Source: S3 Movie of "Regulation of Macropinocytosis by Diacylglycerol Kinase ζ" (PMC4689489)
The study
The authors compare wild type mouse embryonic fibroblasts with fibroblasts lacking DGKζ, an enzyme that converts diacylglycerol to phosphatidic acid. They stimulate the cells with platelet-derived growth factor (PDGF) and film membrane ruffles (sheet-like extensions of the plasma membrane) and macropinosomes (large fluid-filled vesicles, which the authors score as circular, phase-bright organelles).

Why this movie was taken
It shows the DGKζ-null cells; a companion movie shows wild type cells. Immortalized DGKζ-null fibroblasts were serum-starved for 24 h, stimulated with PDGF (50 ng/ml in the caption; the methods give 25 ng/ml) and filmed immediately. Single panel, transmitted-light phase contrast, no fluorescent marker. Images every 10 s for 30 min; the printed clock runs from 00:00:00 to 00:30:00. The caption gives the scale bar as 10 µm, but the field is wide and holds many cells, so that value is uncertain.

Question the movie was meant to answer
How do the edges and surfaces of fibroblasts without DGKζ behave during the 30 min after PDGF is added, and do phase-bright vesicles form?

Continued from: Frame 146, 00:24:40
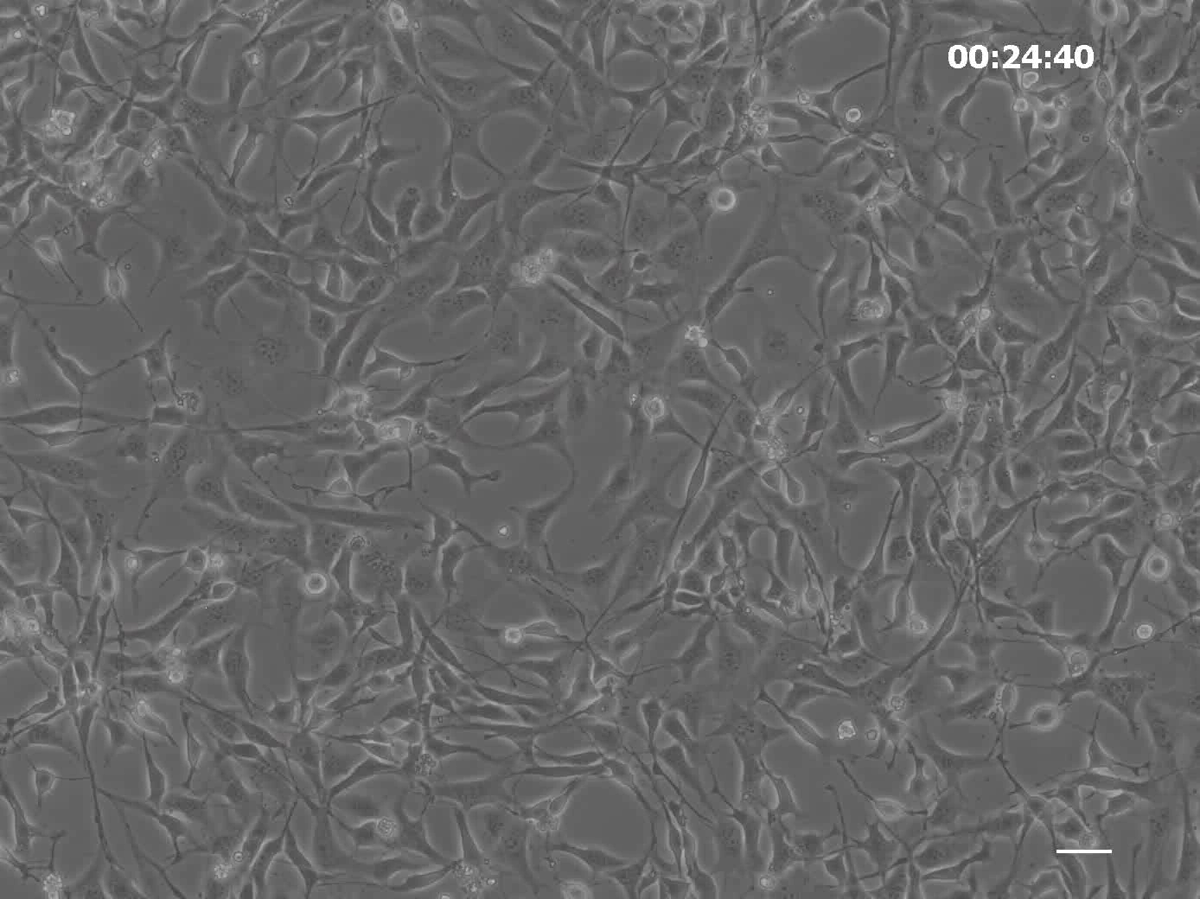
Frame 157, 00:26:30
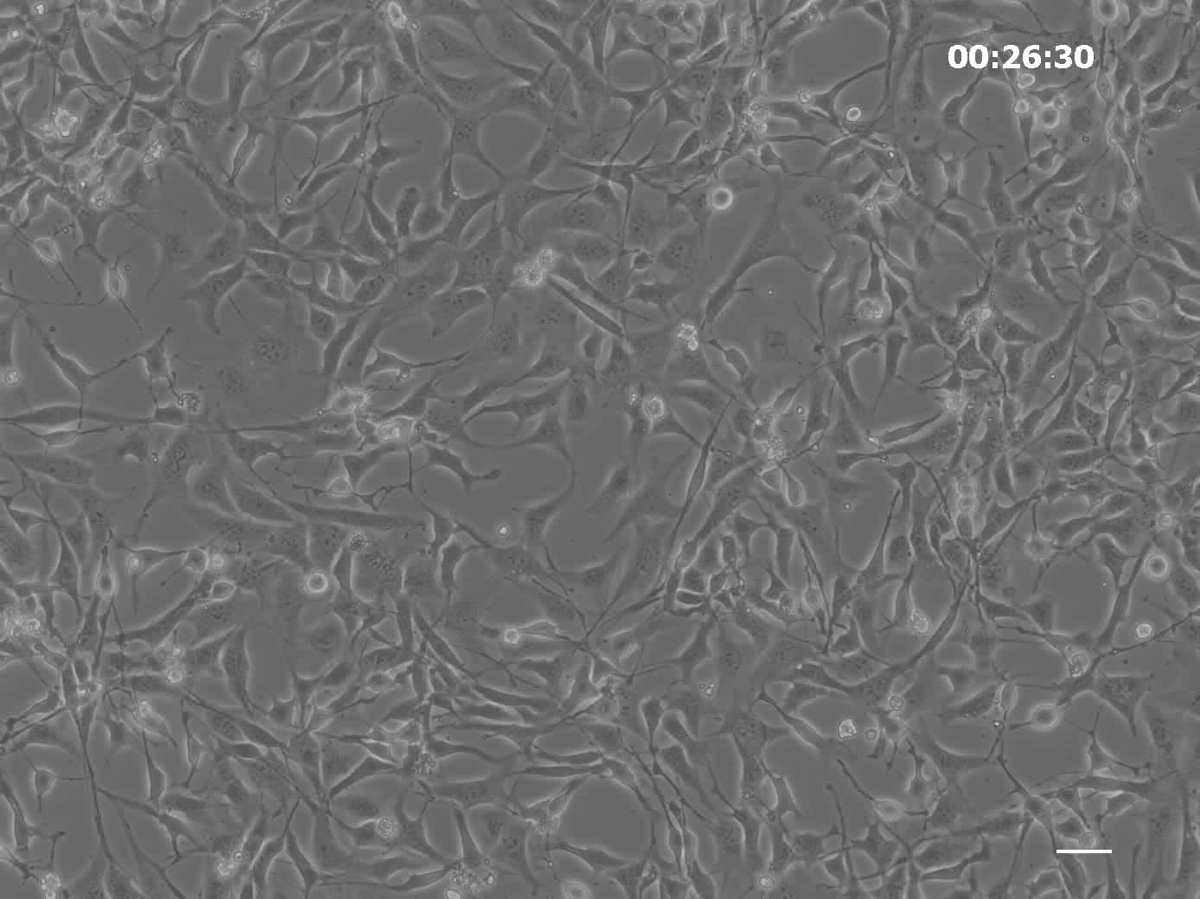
The second DGKζ-null division has produced two rounded halves, each with its own outline by 26:30, still pressed together. In contrast, the flat cell that began drawing in at about 11:00 is losing its knobbly surface and becoming a smooth, haloed round cell. It could be dying, or rounding up for mitosis, and nothing here separates the two. A spindle near the layer's edge and a lens-shaped cell beside a gap are now also compact and haloed, so where margins move visibly, they mainly retract. No new PDGF ruffle is evident.

A small granular cluster crosses the packed spindle cells almost in a straight line. It covers about two and a half scale-bar lengths in 110 seconds without catching, while the cells below keep their outlines, so medium flow persists.

A larger bright clump beside a gap behaves differently. By about 25:20 its compact rosette has become a lobed body with a separate bead, yet it stays nearly in place on unmoved cells. It may be pivoting on an adhesion under the same flow, or blebbing as a cell dies. Neither is a PDGF ruffle, and the beads should not be scored as macropinosomes.

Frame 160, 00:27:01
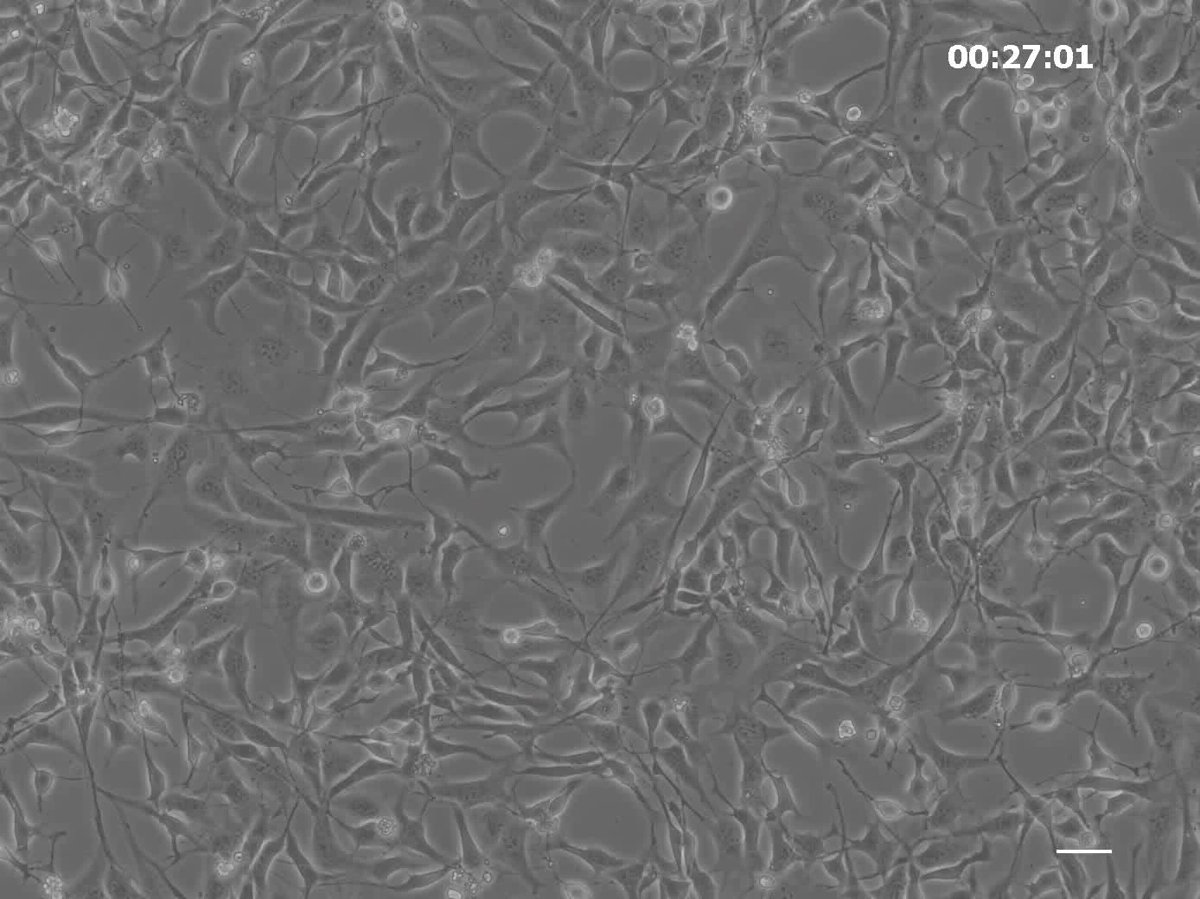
The attached DGKζ-null fibroblasts still show no visible PDGF response at 27:01. Over these 31 seconds their tapering processes and inward-bowed margins stay in place around the same gaps, and I can resolve no ruffle or convincing new phase-bright vesicle. So short an interval adds little to the muted response, and it cannot say whether Rac activation is limiting.

Two loose bodies separate medium flow from cell behaviour more cleanly than before. A small granular cluster glides steadily over the cell layer for a little over half a scale-bar length. Meanwhile, a tiny speck crosses an open gap in roughly the same direction and covers about half a scale bar, with no visible cell beneath it. Similar motion over cells and over bare substrate argues that the medium, not the fibroblasts' actin, carries both.

The lobed clump beside a gap now holds its shape and position, so its earlier rearrangement has not continued. That fits a brief pivot on an adhesion better than sustained blebbing, though blebbing could have paused.

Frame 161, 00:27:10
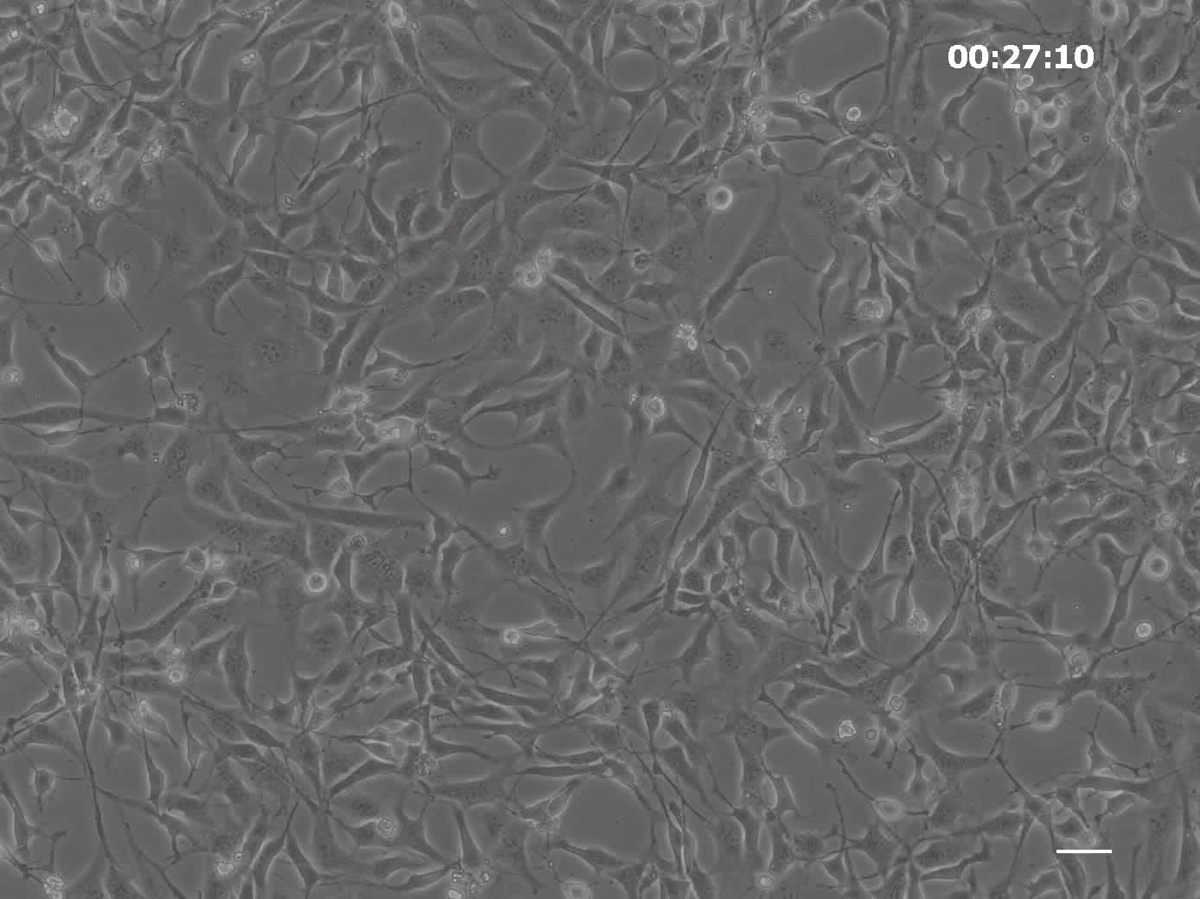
The attached DGKζ-null fibroblasts show no visible response to PDGF over these 10 seconds. Their tapering processes and inward-bowed margins match between frames, including around the small gaps in the crowded layer. I can resolve no ruffle or new phase-bright vesicle, but so short an interval says little about whether Rac activation is limiting.

The one clear change is a small, irregular bright body that comes further into the field, over packed cells that do not move. It covers roughly a quarter of the scale bar, about the pace of the freely gliding fragments seen earlier and too fast for a crawling fibroblast. It is probably debris or a piece of a dying cell carried by the medium. It was already bright at the field's edge and no ruffle came before it, so it should not be scored as a macropinosome.

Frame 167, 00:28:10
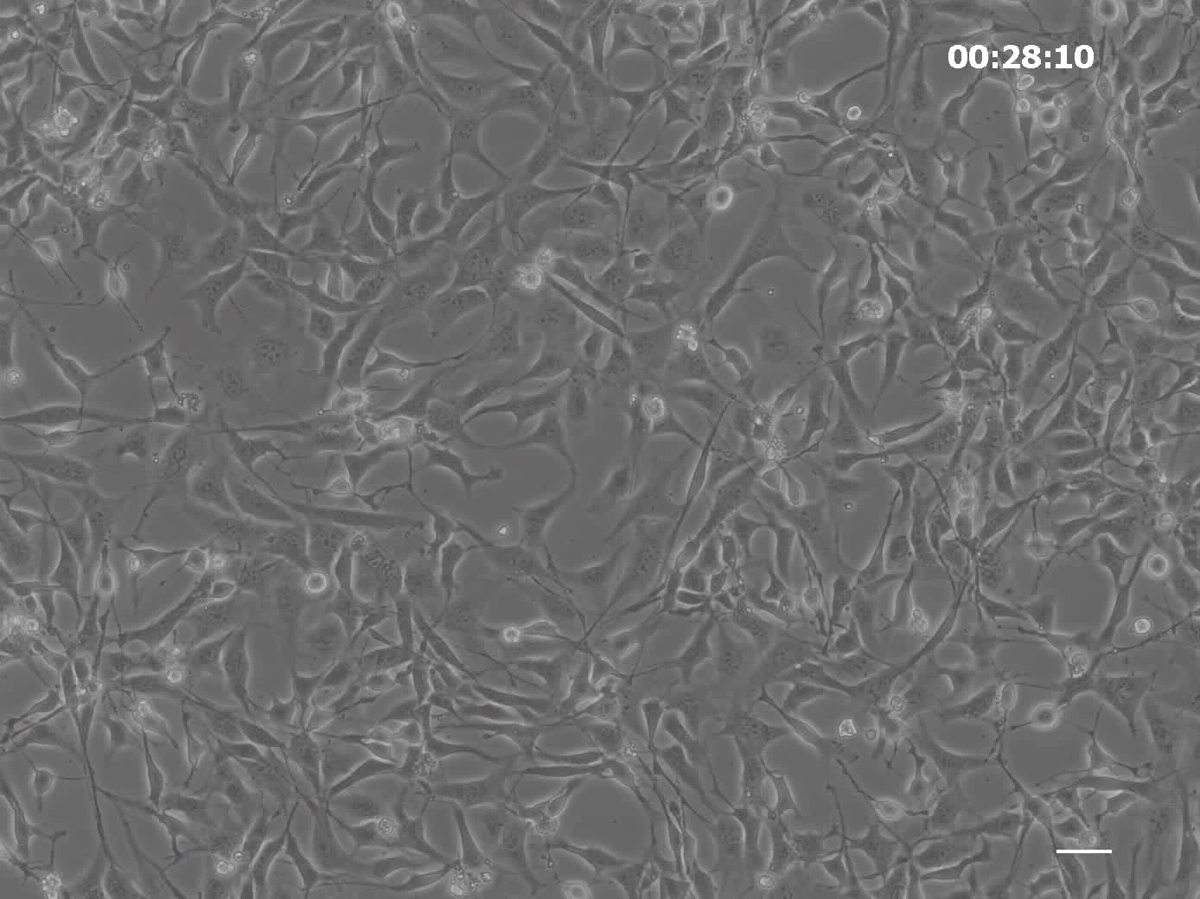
A long-rounded DGKζ-null cell beside a gap starts to change shape: its bright outline, nearly circular before, is becoming oval by 28:10. It may be a mitotic cell beginning to elongate, or a loosely attached cell deforming, and one minute cannot decide. The spread cells around it show no visible PDGF response. Most of their tapering processes and inward-bowed margins keep their places, and I can resolve no ruffle or convincing new phase-bright vesicle. With under two minutes of filming left, the response remains muted, but its cause cannot be read from this movie alone.

The irregular bright body that came in from the field's edge now slows sharply, which corrects my grouping of it with the freely gliding fragments. It covers about a quarter of the scale bar in the first 10 seconds, then needs the remaining 50 to move roughly the same distance again, while the packed cells below hold their outlines. It has probably begun to drag or catch on those cells while the medium keeps pushing it. A bright body held over a cell like this could pass for a macropinosome in a single late frame, but it arrived from elsewhere already formed.

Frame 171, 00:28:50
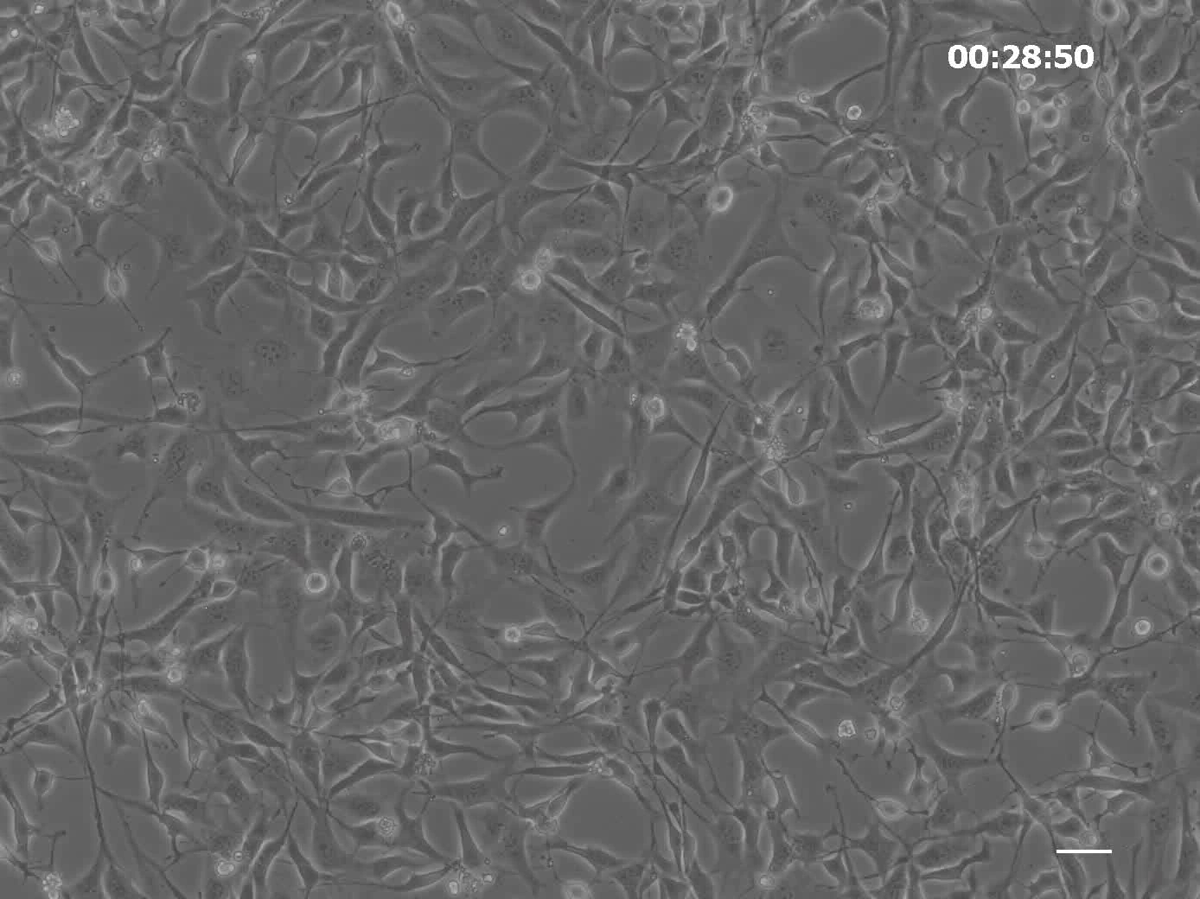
The rounded DGKζ-null cell beside a gap becomes more clearly oval by 28:50, still without a waist. Elongation of a rounded cell fits mitosis, but without a furrow or visible chromosomes this is a guess. The spread cells show no visible response to PDGF over these 40 seconds. Their tapering processes and inward-bowed margins match throughout, including around the large central gap and among the bundled spindle cells below it. I can resolve no ruffle or convincing new phase-bright vesicle, though so short an interval adds little about whether Rac activation is limiting.

A small granular cluster slides over those spindle cells, a little over half a scale-bar length in all. It ends over the bright-edged end of a cell bordering a lower gap, while the cells it crosses keep their outlines. Its pace resembles that of the earlier gliding fragments, so medium flow probably still carries it as debris or part of a dying cell. Its grape-like beads could pass for a group of macropinosomes in the final frame, but they arrived together from neighbouring cells rather than forming there.

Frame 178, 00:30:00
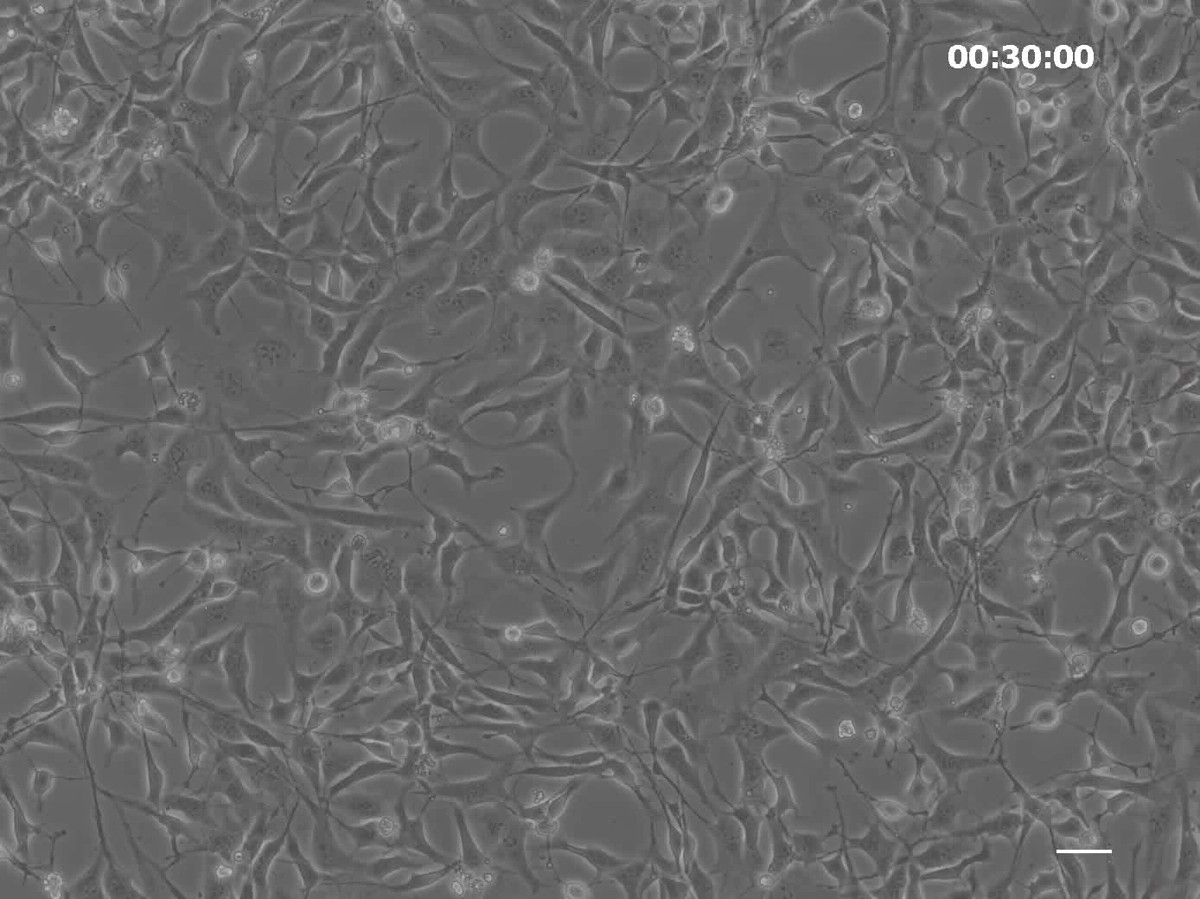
The DGKζ-null fibroblasts finish 30 minutes of PDGF with many cells more drawn in than they began. The star-shaped cell, a spindle and a lens-shaped cell are compact and haloed, and a formerly flat cell is now a smooth round one. Most others keep roughly their places around the same gaps, and no broad lamellipodium has filled one. The spindle that ruffled before 8 minutes still holds its single small bright vesicle near its edge, the clearest probable macropinosome here. Weak, local ruffling fits poor Rac activation without DGKζ-derived phosphatidic acid, but this movie measures neither Rac nor receptor signalling. In the companion movie many wild type cells ruffle, but they are less crowded.

The clearest movement in these 70 seconds is again passive. A bright, irregular fragment slides a little over two and a half scale-bar lengths at a fairly even pace, ending below a ringed body beside a gap while the cells it crosses hold their outlines. It is the body that slowed at 28:10, so that catch was temporary. Medium flow probably carries it, so its final perch over a cell should not be scored as a macropinosome.

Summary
In fibroblasts, PDGF receptors normally drive PI3-kinase and Rac. Branched actin then lifts membrane into ruffles, some of which seal as macropinosomes. In other work, DGKζ-derived phosphatidic acid helps release Rac through PAK1, and DGKζ-null fibroblasts have reduced Rac1 activity (PMC8042443).

Here, the starved DGKζ-null cells begin as crowded spindles and stars with inward-bowed margins (00:00:00). Most never ruffle visibly. At least two probably do so locally. One spindle beside a gap shows changing dark folds at 00:05:30, which contract by about 00:07:40, turn into bright vesicles by 00:09:30 and merge into one by about 00:12:40.

The layer also remodels slowly. A star-shaped cell, a spindle and a lens-shaped cell draw in and gain haloes by 00:26:30, and a flat cell blebs from about 00:11:00 and ends round. Two cells probably divide, pinching at about 00:13:20 to 00:16:10 and 00:24:00 to 00:26:30. Bright material drifts, catches and slips over the layer throughout, probably dying cells and debris carried by medium flow.

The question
The movie answers this partly. DGKζ-null edges show no broad ruffling or spreading after PDGF, and where edges move visibly they mainly retract (compare 00:05:40 with 00:30:00). Phase-bright vesicles do form, but rarely: the spindle beside a gap (00:05:30 to 00:12:40) is the clearest case, and a cell at the central gap (00:05:30 to 00:09:30) is a probable second. Most other bright bodies over cells arrived already formed.

The wild type companion, at nearly the same magnification, shows dark ruffles in many cells by about 3 minutes and closing rings followed by bright vesicles over the next several minutes. Magnification alone therefore does not explain the quiet here. The response looks reduced rather than absent, which fits weak Rac activation but does not measure it. Two cautions remain: focus is soft until 00:05:30, when early ruffles could have been missed, and the null field is more crowded.

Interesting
First, some cells without DGKζ still appear to complete macropinocytosis (00:05:30 to 00:12:40). I am fairly sure of the fold-to-vesicle sequence, but fluid uptake is inferred. Labelled dextran would test it, and blocking phospholipase D or other DGKs would show whether they supply the phosphatidic acid.

Second, attached cells retract and round up (star-shaped cell, 00:00:00 to 00:26:30; flat cell, 00:11:00 to 00:27:01). The shape change is clear; whether it reflects Rho-driven contraction, death, mitosis or filming stress is not. Some wild type cells also round up, so it need not come from DGKζ loss. DNA and death markers, a RhoA biosensor and a ROCK inhibitor would separate these. The two probable divisions, seen after 24 h of starvation, suggest some cells had not left the cycle.

Third, loose bodies catch and release separately under a shared drift (granular clump, 00:13:20 to 00:17:00). Temporary adhesion to the layer is likely; that they are dying cells is a guess. Annexin V staining, controlled flow and integrin blockade would test both.

